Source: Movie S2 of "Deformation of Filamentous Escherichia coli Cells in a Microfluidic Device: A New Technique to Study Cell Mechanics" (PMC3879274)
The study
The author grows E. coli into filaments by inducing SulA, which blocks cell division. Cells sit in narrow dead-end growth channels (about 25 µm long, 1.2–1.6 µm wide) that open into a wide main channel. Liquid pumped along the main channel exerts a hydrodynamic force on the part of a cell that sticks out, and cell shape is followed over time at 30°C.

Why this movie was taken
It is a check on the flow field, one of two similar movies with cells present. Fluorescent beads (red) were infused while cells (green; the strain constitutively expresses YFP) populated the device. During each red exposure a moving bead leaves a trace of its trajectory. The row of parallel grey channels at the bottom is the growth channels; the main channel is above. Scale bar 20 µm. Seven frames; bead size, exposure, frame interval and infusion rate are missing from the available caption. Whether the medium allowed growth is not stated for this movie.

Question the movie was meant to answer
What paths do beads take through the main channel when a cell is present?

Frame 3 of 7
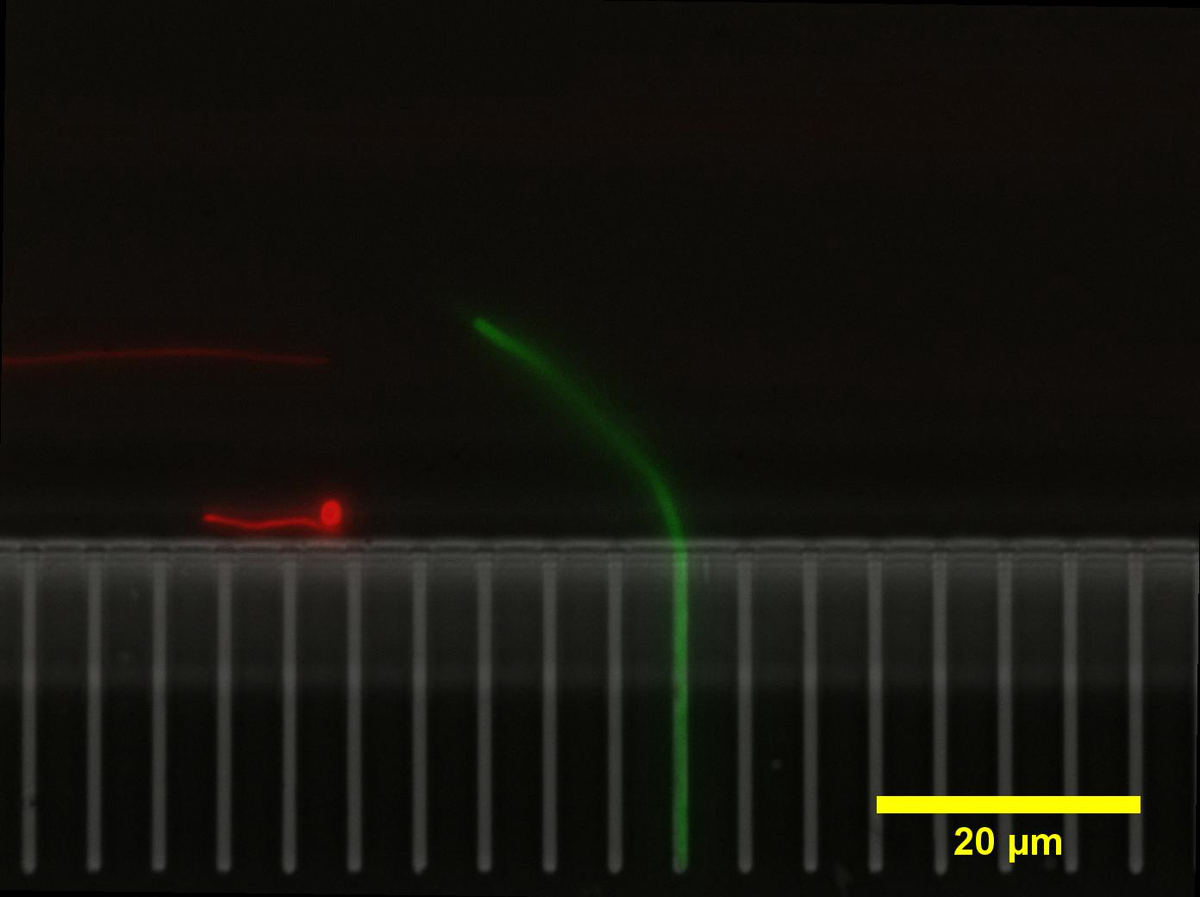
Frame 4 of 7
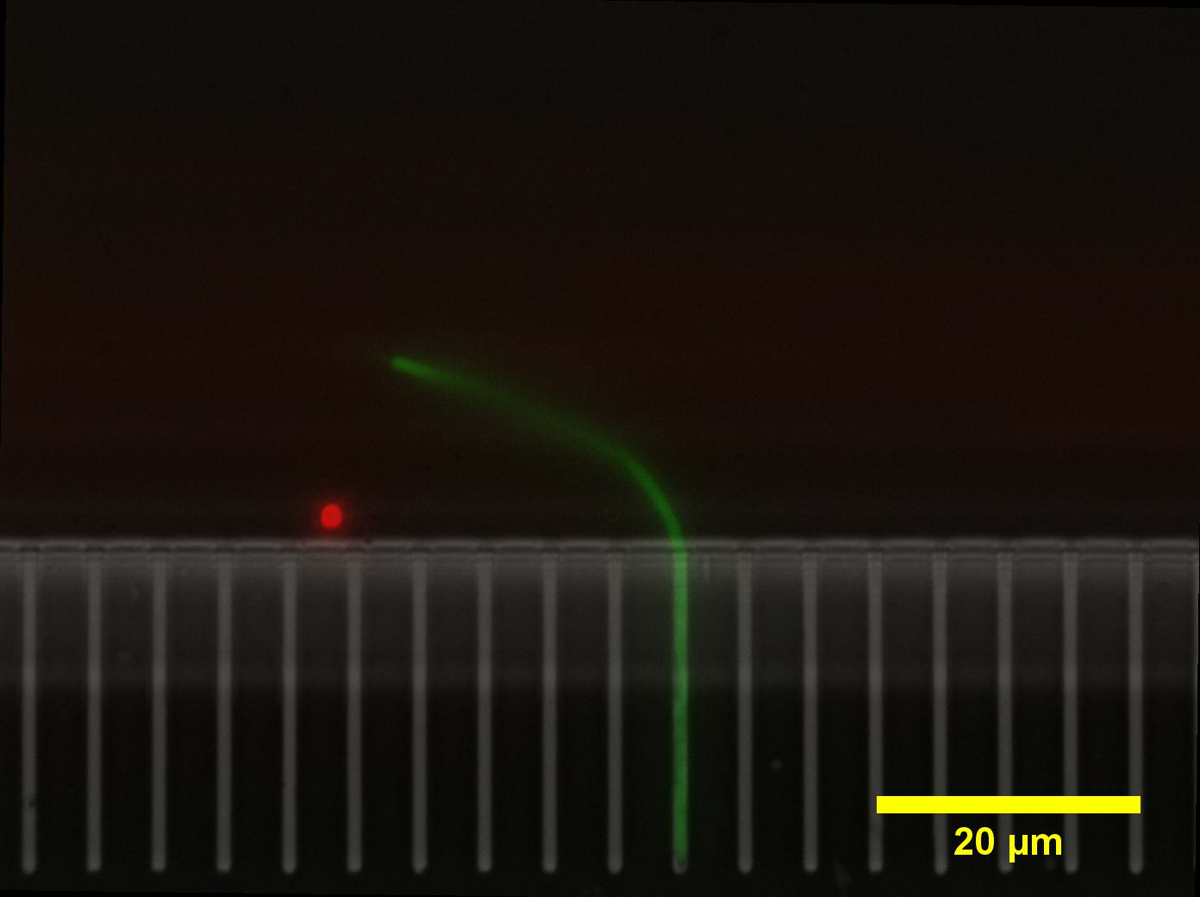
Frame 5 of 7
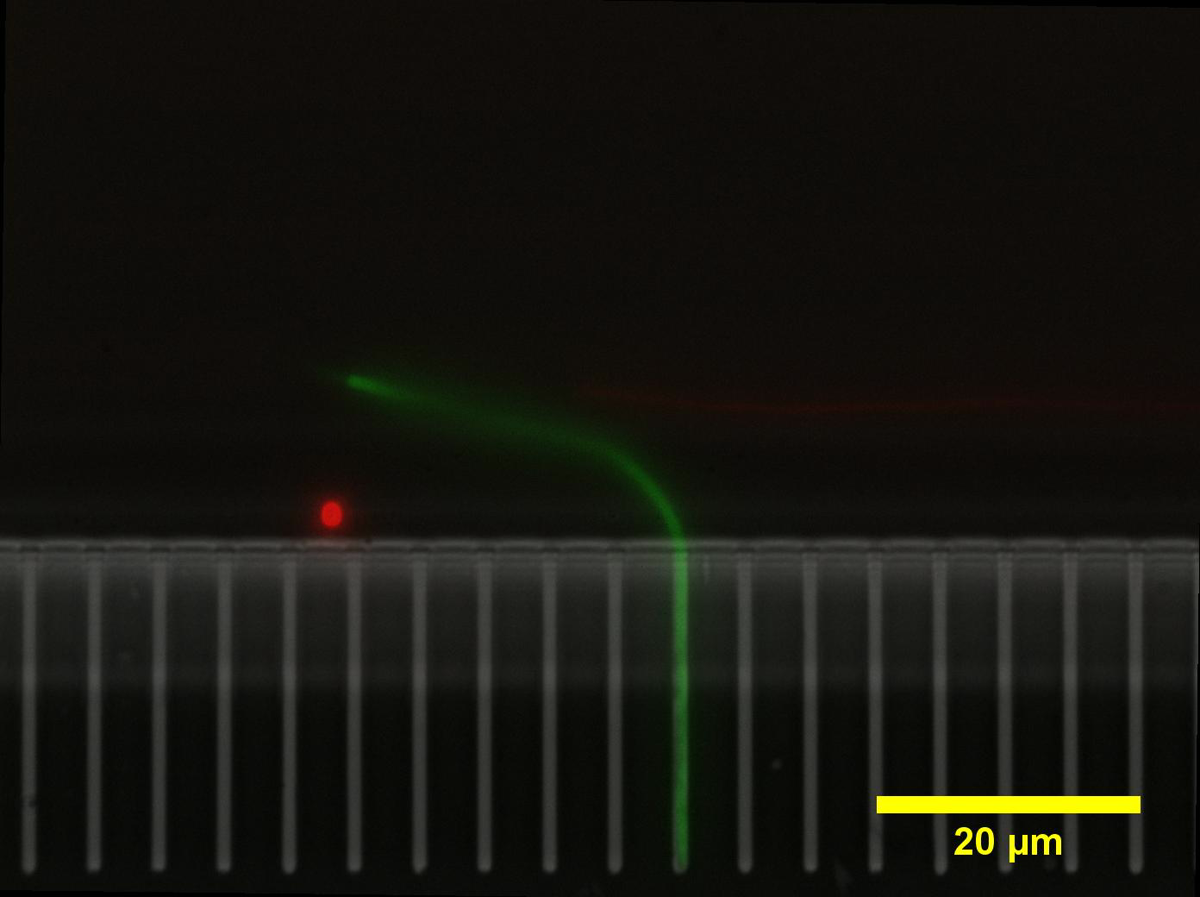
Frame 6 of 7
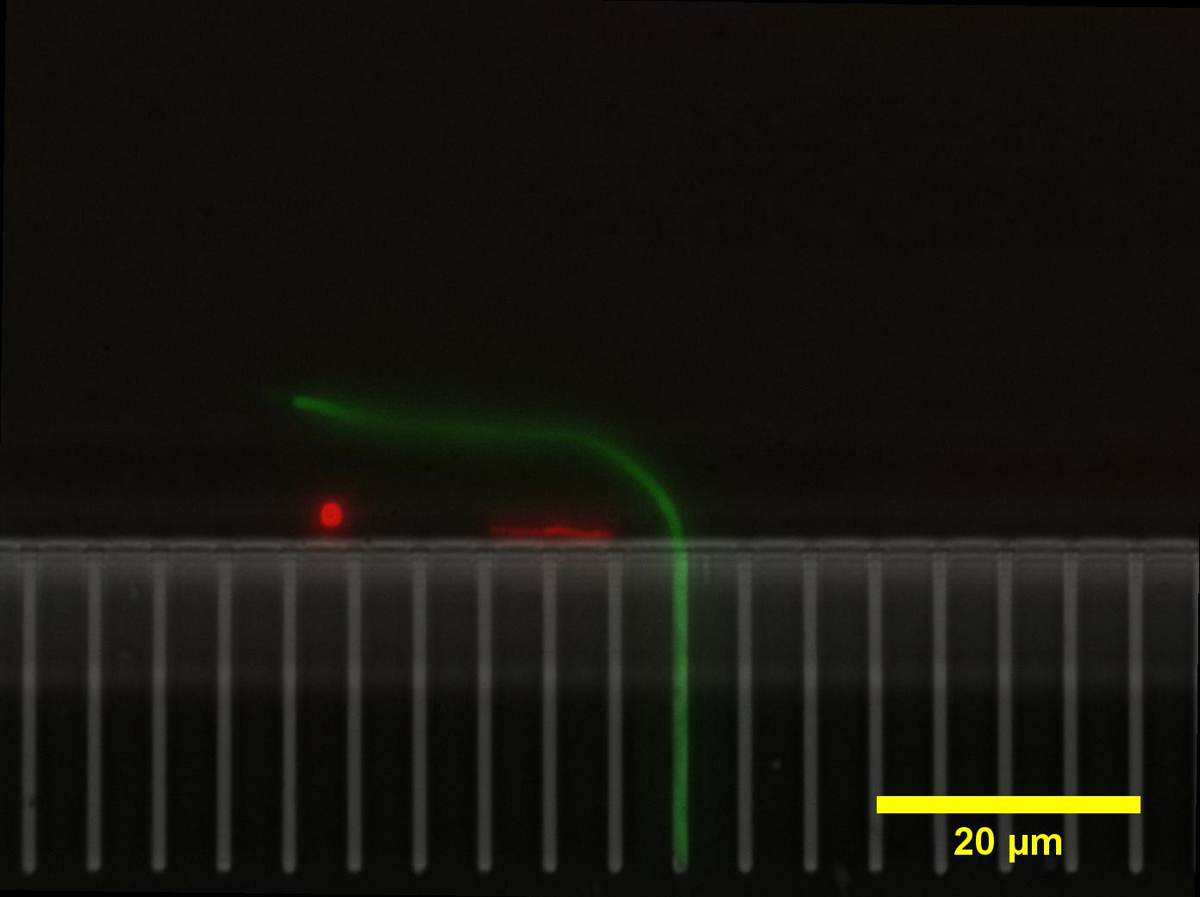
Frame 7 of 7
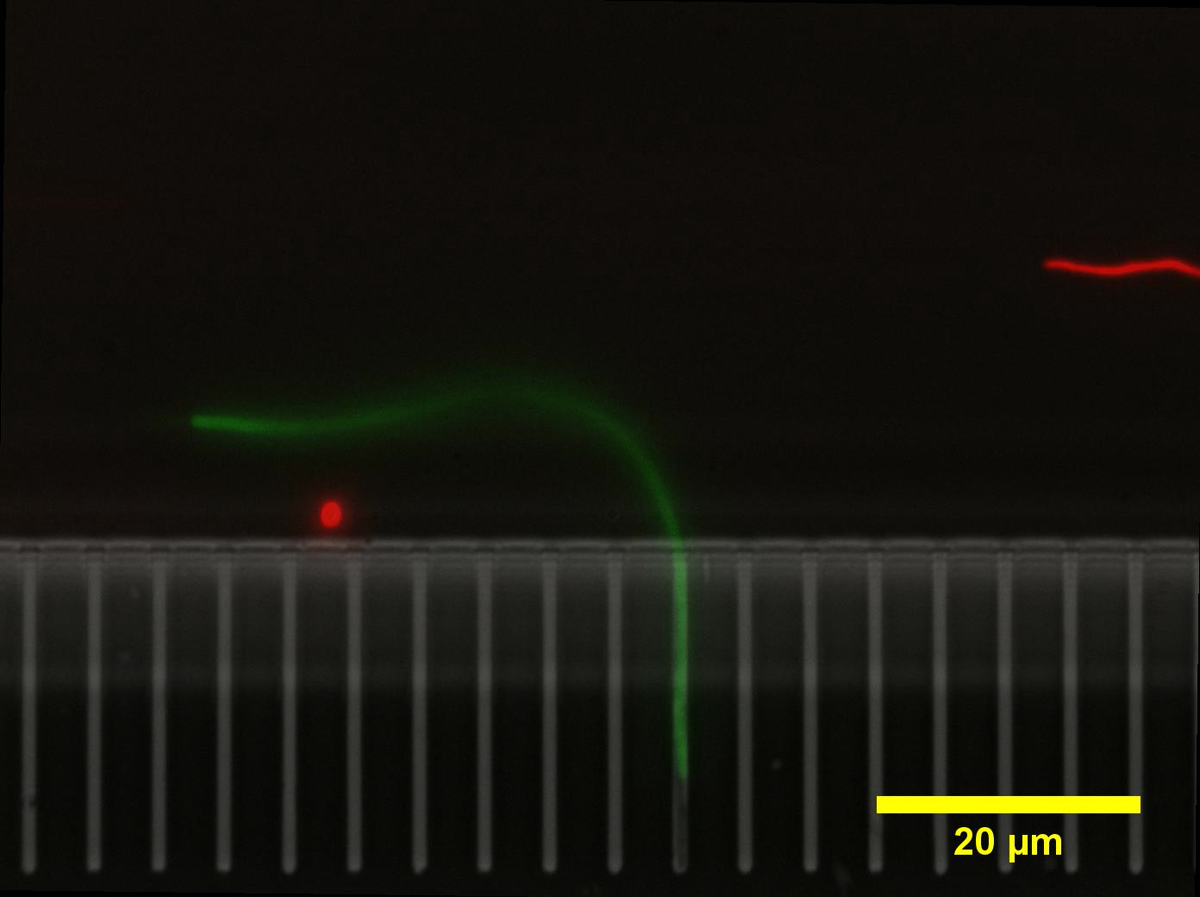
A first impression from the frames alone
The bend travels outward with the cell wall when the filament slips, as if curvature had been written into it. Seen: in frame 6 the sharpest bend lies close to the mouth. In frame 7, after the inner pole withdraws about 6 µm, the bend near the mouth is shallower, the strongest curvature lies farther out, and the midsection forms a hump higher above the wall than the free pole. The shallow reverse curve stays at a similar distance from the pole. Known: a clamped elastic rod under one-way drag should bend most at the clamp and in one sense only. Inference: some curvature was retained in the peptidoglycan during bent growth and carried along as the cell slid. An out-of-plane bow could produce the same projection, and one slip event in one cell is thin evidence.

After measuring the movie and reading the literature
Growing bacterium keeps its bend while sliding out
In one growing bacterial filament that slipped about 6 µm out of its channel, the bend moved outward with the cell instead of staying at the channel mouth, as expected if the cell had partly set in its bent shape; a second cell repeats this only in part.

First, the limits. This movie has no flow stop, no 3D data and no wall markers, so retained curvature is inferred, and one of the four larger slips I could test speaks against it.

What is seen is clear. Between frames 6 and 7 the inner pole withdraws 6.3 µm. The bend at the channel mouth weakens, the broad curvature maximum moves out to 15-20 µm, and a crest forms about 2 µm farther from the wall than the tip. A weak reverse curve stays 9-10 µm from the free pole. The cell grows about 6% per frame.

The hump matters most. A straight elastic rod in one-way drag should turn towards the flow but not past it; this filament passes it by about 13°. I predicted each frame from the one before with an elastic rod and two fitted parameters. For frames 6-7 the errors were 13.1° for a straight rod, 12.7° for a bend retained at the mouth, 3.1° for one fixed to the pole and 2.0° for one carried with the wall, ranked alike in 3 of 3 drag settings. So the bend moved with the cell; whether it follows uniform wall growth exactly is not resolved.

Across both cells, carried curvature beats mouth-fixed curvature in 3 of 4 slips over 2 µm. The exception is an early slip in S1 (4.2 against 1.0°). One of the three supporting slips is weak, because that cell shortened and showed dark gaps. Over all 11 steps the score is 7, 5 or 6 wins depending on drag setting, so this is no general rule. S1 repeats the hump but not the fading bend at the mouth.

Flow angled towards the wall is not supported by bead traces, though few lie near the cell in frame 7. The filament does arch out of focus. A simple planar arch cannot make the crest, but tip contact or a non-planar shape could contribute.

The mechanism is the paper's own. Growing cells stay curved after the flow stops (Fig 3B); non-growing cells recover (Figs 3A, 4), and none of 31 in Table S1 exceeds 69°, though these are shorter. What I did not find in the source is a bend followed through a slip, or the overshoot. Amir et al. 2014 could not be opened, so priority is unsettled. This is a modest new case of growth-dependent plastic bending; its seat in the peptidoglycan is untested.

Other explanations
1. Elastic bend only, base angle changed by the slip (about 8%). For: the base is supported, not clamped (Text S2); it fits early frames well. Against: it stays below 90° in all fits of frames that pass 90°, and its best fits to frame 7 need base angles of -25 to -35°, while Table S1 lists +7 to +30° for 31 non-growing cells.
2. Out-of-plane bow alone (about 5%; a bow is certainly present). For: blurred middle; Text S1 says cells rise up to 5-6 µm. Against: a projected planar one-sense bend cannot have a crest farther out than its tip. A non-planar shape could add the reverse curve.
3. Tip contact, friction or buckling during the slip (about 12%). For: sharp tip, arched middle. Against: the tip advances every frame and the S1 hump builds over several frames. Not excluded without z data.
4. Flow angled to the wall, or unsettled shape (about 4%). Moving-bead traces in S2 lie mostly within about 2° of the wall direction; the exception, a trace crossing the cell in frame 2, tilts 4-6° away from the wall, the wrong way for the hump. There are few traces near the cell in frame 7, and the frame interval is unreadable.
5. Tracing or compression artefact (about 1%): visible by eye and stable to smoothing.

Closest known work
PMC3879274 (source, opened) is the nearest: same device, same mechanism, shown by stopping flow. Left as new: a bend carried outward through a slip under continuing flow, and the hump past the flow direction.
Amir et al. 2014 PNAS, PMC4000856 (tried, not in the open collection): the source says it used essentially the same setup and found elastic or plastic deflection. Its profiles could not be checked, so priority is not settled.
PMC4471898 (opened, passages): compressed E. coli largely keep the deformed shape; it also summarises flow bending leaving a curved shape. Differs: compression, no sliding filament.
PMC5832919 (opened, passages): review stating that bent cells later straighten. Differs: longer-term recovery, no slip.
PMC13484413 (not opened, abstract opening only): theory of shape memory in growing visco-elasto-plastic rods. Differs: general model.
PMC9326267 (not opened, abstract opening only): flow bending of filamentous cyanobacteria. Differs: measures stiffness.

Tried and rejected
The first tracing pass stopped early in the blurred middle and was replaced. Single-point curvature peaks depend on smoothing and are not used. Raw transport without elasticity favours wall transport for S2 6-7 (7.5° against 13.7° mouth-fixed, 10.5° pole-fixed) but is mixed in S1: mouth-fixed wins at 19-20 (3.3 against 5.1°) and 20-21 (4.3 against 6.6°). In the first model run, straight-rod fits hit the base-angle limit of -20°; the range was widened to -40° and the result stood (two S1 fits still sit at the -40° edge in the main setting). A rule that curvature always moves with the wall was rejected: the 11-step score is only 7, 5 or 6 wins by drag setting.

